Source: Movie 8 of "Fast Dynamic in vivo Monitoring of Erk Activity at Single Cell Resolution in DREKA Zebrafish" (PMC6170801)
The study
The authors made a transgenic zebrafish line, DREKA, that expresses a kinase translocation reporter for Erk (ERK-KTR-Clover) under the ubiquitin promoter, and test it in living embryos, including with drugs added to the water.

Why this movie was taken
To use the reporter to follow uptake of a small compound. A 55 hpf embryo is embedded in agarose containing 10 µM trametinib, a MEK1/2 inhibitor; skin epithelial cells are filmed. Green is the mClover-tagged reporter. By design it sits mainly in the nucleus when Erk is inactive and in the cytoplasm, sparing the nucleus, when Erk is active. There is no separate nuclear marker. Single panel, confocal, 40x objective, maximum projections of z-stacks about every 2 min for about 1 h. The printed clock runs from 0 to 1:07:46; filming began about 10 min after the compound was given. Scale bar 25 µm.

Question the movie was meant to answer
Does the reporter's distribution in skin cells change during exposure to the compound, and if so when and in which cells?

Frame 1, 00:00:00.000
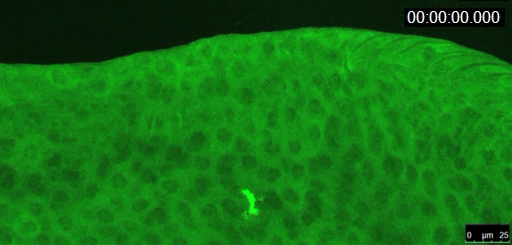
The skin of this 55 hpf embryo is a thin epithelium, known at this age to have an outer periderm over basal cells, and the projection can overlay the two. In such cells, growth factor receptors typically drive Ras, Raf and MEK1/2, and MEK phosphorylates Erk. Active Erk phosphorylates ERK-KTR-Clover, which favours its export from the nucleus; when Erk falls silent, phosphatases strip the phosphates and the reporter is imported again. Its location therefore reflects a running balance between kinase and phosphatase. Trametinib blocks MEK, so once it has diffused through the agarose and entered a cell, Erk should lose its input and the reporter should move into that nucleus, making each cell a sensor of drug arrival.

About 10 minutes into exposure, most readable cells still appear to have active Erk: reporter fills the cytoplasm and spares rounded areas that are almost certainly nuclei, though no nuclear marker confirms this. The exclusion is uneven, strong in many cells away from the embryo's edge and weaker in some near it, such as one ringed nucleus. That could mean lower Erk activity, early inhibition, or overlying cytoplasm in the projection; one frame cannot separate these. The intensely bright, irregular body is unidentified and cannot be read as a reporter response.

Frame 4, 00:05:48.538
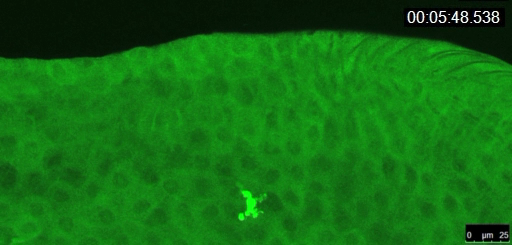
Many skin cells are losing the contrast between nucleus and cytoplasm, as expected if MEK is starting to be blocked and Erk is no longer driving reporter export fast enough to balance import. The change is gradual: nuclei that were sharply spared at the start grow fainter over these six minutes, most clearly toward the embryo's edge and through the middle of the field, while many cells farther from the edge still exclude the reporter. No nucleus is convincingly brighter than its cytoplasm, so at most this is a partial shift, roughly 16 minutes into exposure. The embryo's outline also moves slightly, so a change in focal depth or in the overlap of skin layers could blur nuclei in the same way; inhibition is likely but not yet established.

The intensely bright body becomes more lobed and branched in steps. It may be a motile cell, perhaps an immune cell, though its identity remains unproven.

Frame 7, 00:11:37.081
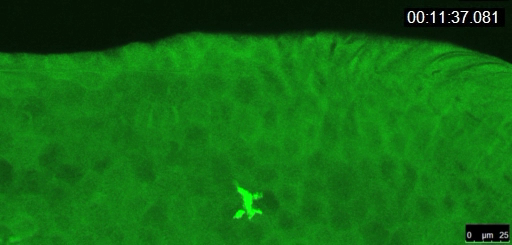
Erk output now seems to be falling across most of the skin, with the reporter part of the way toward equal concentration in nucleus and cytoplasm. Nuclei that were still spared six minutes ago fade steadily, including many farther from the edge, and near the edge and mid-field the tissue looks almost even. Overall fluorescence holds up, which fits reporter moving between compartments better than reporter being lost. With MEK blocked, phosphatases would outpace the remaining Erk activity, so import would be overtaking export. The clearest of the originally spared nuclei have lost only about half of their contrast and are still roughly 8% dimmer than their cytoplasm, so most cells are approaching the crossover but have not passed it, about 22 minutes into exposure.

The response is uneven: scattered cells away from the edge and toward both sides keep dark centres. They may receive drug later, lie deeper, or start with more active Erk. Some of these dark patches are broad and diffuse and may not be nuclei. The loss of contrast spans much of the tissue and progresses in one direction, which strengthens the case for inhibition, although the embryo's outline also shifts and blurs over these minutes, so defocus may contribute.

The bright body keeps reshaping its branches while staying roughly in place.

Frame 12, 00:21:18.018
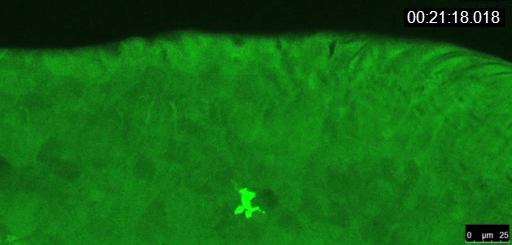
Reporter probably passes through equal concentration in many nuclei now, as Erk output stays low or keeps falling, about 31 minutes into exposure. Many of the remaining spared nuclei farther from the edge fade into their cytoplasm, and from about clock 17 minutes the skin shows its lowest contrast. That evenness need not mean that import and export have settled: nuclear signal relative to cytoplasm still creeps upward, and a cell crossing from exclusion to accumulation has to look uniform on the way. A near-uniform signal shows loss of exclusion rather than clear nuclear accumulation.

Near the edge, a rounded area becomes distinctly brighter than its surroundings by clock 13.5 minutes and persists. It could be an early nuclear gain, but at roughly 18 µm across it is wider than the spared nuclei, so a whole cell or a bulge in the shifting skin is as likely.

A few broad dark patches persist. A round one beside the bright body, about 11 µm across, keeps its full contrast while the nuclei around it fade. These may be slow responders, or not nuclei at all. The bright body shortens its upper branches and becomes more compact without migrating, consistent with a living, motile cell.

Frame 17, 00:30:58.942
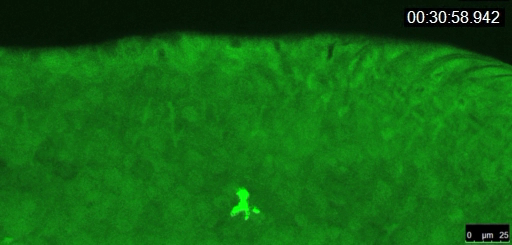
Reporter is probably now moving past equal distribution into net nuclear accumulation, about 41 minutes into exposure. From about clock 25 minutes the even skin becomes mottled with faint, rounded brighter patches, and by 29 to 31 minutes they are recognisable on both sides of the field. Most are about 6-10 µm across, close to the nuclei that were spared at the start and smaller than the wider bright area noted earlier. The gain is steady rather than sudden. With MEK blocked and little Erk left to drive export, dephosphorylated reporter would keep entering nuclei. The contrast is low and no nuclear marker confirms it, so overlapping layers remain possible.

The round dark patch beside the bright body behaves differently: it stays dark, at nearly full size, through about clock 29 minutes, then is gone by 31, within one two-minute step. Reporter enters the surrounding nuclei over many minutes, so this abrupt loss fits poorly with a late-responding nucleus. A cell or gap that closed, moved or left the imaged depth is more likely, though its identity is unknown. Elsewhere, broader dark patches fade gradually.

The bright body extends and retracts its lower branches without migrating.

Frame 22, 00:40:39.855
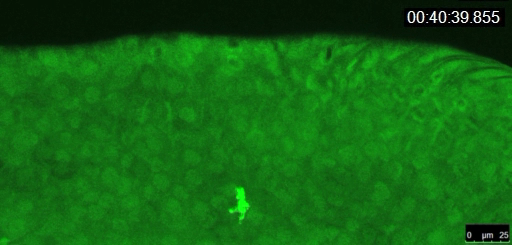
Skin cells have now passed the balance point and become net importers of the reporter, as expected if MEK stays blocked and too little Erk activity remains to drive export. The faint patches seen at clock 31 minutes sharpen in place into many discrete, rounded nuclei, brighter than the surrounding cytoplasm. The gain runs at a nearly constant pace through the whole interval, with no pause by its end, about 51 minutes into exposure. Because the embryo's edge barely moves while contrast rises and reverses the original pattern, defocus or layer overlap is now a weaker explanation.

Most nuclei are about 6 to 9 µm across, perhaps reflecting two skin layers, though the projection cannot assign them. Even the broad dark area toward one side now contains brighter nuclei, so it was not simply unresponsive. Near the curved edge, among the striations, several small rings have become clear. Their dark centres were not distinct at the start and are only about 3 µm wide, too small for the spared nuclei, and their rims brighten over the same minutes as the nuclei. The rims may be curved or indented nuclei filling with reporter around something unlabelled, or other structures entirely.

The bright body withdraws and extends short branches without migrating.

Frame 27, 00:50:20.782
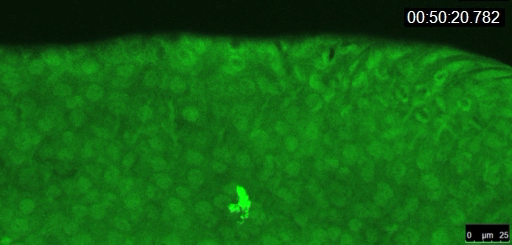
Reporter keeps accumulating in skin nuclei, as expected if MEK remains blocked and dephosphorylated ERK-KTR-Clover still enters faster than it leaves. Across most of the field, nuclei gain contrast gradually, at much the same pace throughout these ten minutes. Many already visible nuclei become crisper while their cytoplasm looks relatively darker, including one beside a thin bright line, and others emerge in areas that were still even. About an hour into exposure, the response is widespread and shows no recovery of Erk activity.

The small rings near the curved edge keep dark centres and become sharper, with at least one rim continuing to brighten alongside the nuclei. That shared timing suggests their rims take part in the reporter's redistribution, although it does not identify them. A ring about 10 µm across now shows within the broad bright area near the edge. That area is therefore more likely a whole cell than one reporter-filled nucleus. Its centre could be a nucleus still excluding reporter or an unlabelled inclusion, but slight tissue drift may also expose different layers.

The bright body shortens and then regrows a side branch, without migrating.

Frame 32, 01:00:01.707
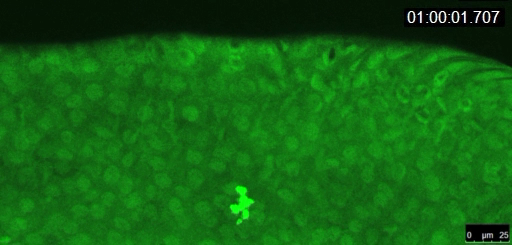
Erk output stays low in the skin, and reporter is still entering nuclei slightly faster than it leaves, about 70 minutes into exposure. The same nuclei across much of the field continue to gain contrast through the whole interval, with the cytoplasm between them looking darker, at a pace perhaps a little slower than before. Some slowing is expected as the cytoplasmic pool shrinks and import comes closer to matching residual export, but a final balance has not been reached. No cell visibly returns to nuclear exclusion, so there is no sign of the tissue escaping MEK block. Some nuclei have a mottled interior with small darker spots, possibly nucleoli, although noise could contribute.

The rings near the curved edge still have dark centres and bright rims. They sharpened as reporter accumulated in the skin, so they are poorly explained as lagging cells that never lost exclusion. They may be a different cell type, or nuclei curved around something unlabelled.

The bright body pushes out side lobes by about clock 54 minutes, then thickens into rounded lobes, still without migrating.

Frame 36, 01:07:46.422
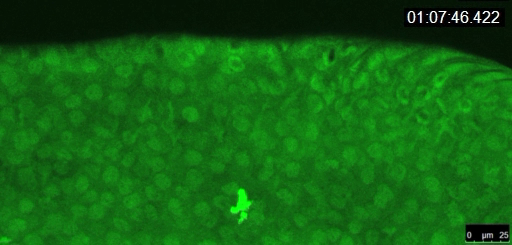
Skin cells hold the reporter in their nuclei about 78 minutes into exposure, as expected if MEK stays blocked. Nuclear gain continues in these last minutes but at roughly half the pace seen around clock 41 to 46 minutes, so import and residual export are probably nearing balance without having clearly reached it. The followed nuclei all remain brighter than their cytoplasm, and none visibly regains exclusion.

Over the hour, most readable skin cells moved from nuclear exclusion through an even signal to accumulation. In much of the field the bright nuclei now lie where dark nuclei lay at the start, once tissue drift is allowed for, so a change of imaged layer alone does not explain the reversal. It fits trametinib reaching the tissue, but its timing includes drug entry, Erk shutdown and reporter transport, so it does not give the moment of arrival. In gastrula-stage zebrafish, MEK inhibition removes most phospho-Erk within 10 minutes while a related reporter takes 40 minutes or more to respond (PMC7615346). Without an untreated embryo here, other causes of falling Erk activity are not excluded.

The rings near the curved edge keep their dark centres, so their identity remains open. The bright body draws in its side lobes and narrows without migrating.

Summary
Skin cells hold ERK-KTR-Clover in a balance: active Erk phosphorylates it and favours export from the nucleus, while phosphatases allow it back in. Trametinib blocks MEK, Erk's activator, so the balance should tip toward import. At clock 0, about 10 minutes after drug addition, most readable cells excluded the reporter from their nuclei, indicating active Erk. Exclusion weakened over the first 6 minutes and was about half lost in the clearest nuclei by 12. The skin was most even between about 17 and 25 minutes, as nuclei passed through equality. Faint brighter nuclei appeared from about 25 minutes, and nuclear contrast then rose steadily, slowing only gradually and most clearly after about 60 minutes. It had not clearly levelled off by 1:07:46, and no skin cell visibly regained exclusion. Probably import was still slightly ahead of the remaining export while Erk stayed low. Overall fluorescence fell only about 8% through the reversal, which fits redistribution better than loss of reporter.

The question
Yes. In most readable skin cells the reporter shifts from excluded (clock 0) through near-uniform (lowest contrast about 17 to 25 minutes) to nuclear (recognisable by 30:59, plain by 40:40, strongest at 1:07:46). Bright nuclei at the end lie, in much of the field, where dark nuclei lay at the start. The movie answers clearly whether distribution changes and roughly when, but less well in which cells first. Early tissue drift and a blurring edge obscure the timing of individual cells, projection mixes skin layers, and no nuclear marker confirms the compartments. The change fits trametinib uptake. In the study's companion movie of untreated skin (Movie 1, about 48-54 hpf), individual nuclei brighten at different times and return within roughly 10-15 minutes, unlike the shared, unreversed shift here. That is not a matched vehicle control, so the movie cannot prove the cause. Nor can it date the drug's entry: in gastrula-stage embryos a related reporter lags phospho-Erk loss by tens of minutes (PMC7615346).

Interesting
Regions near the edge and mid-field lost contrast a few minutes before those farther away, but following single nuclei gave no clear difference. Drug access, cell depth or starting Erk activity could produce such a lead. Confidence is low because the edge moved and blurred in just those minutes. Tracking cells in unprojected stacks with a nuclear marker, from before drug addition, would test it.

Small rings near the curved edge were not distinct at the start. Their dark centres, about 3 µm wide, became clear during the even phase, and at least one rim brightened as nuclei did. They may be nuclei curved around something unlabelled, another cell type, or unrelated structures; cells that simply never lost exclusion are less likely. Nuclear and membrane labels would test this.

The intensely bright body repeatedly extended and withdrew lobes without migrating, before and after the skin switched. Branched skin macrophages in much older larvae (22 dpf) also move their protrusions while staying in place (PMC7237208), so a resident immune cell is possible, but its identity and Erk state are unknown. Macrophage and other lineage reporters, an autofluorescence check and vehicle controls would test this.

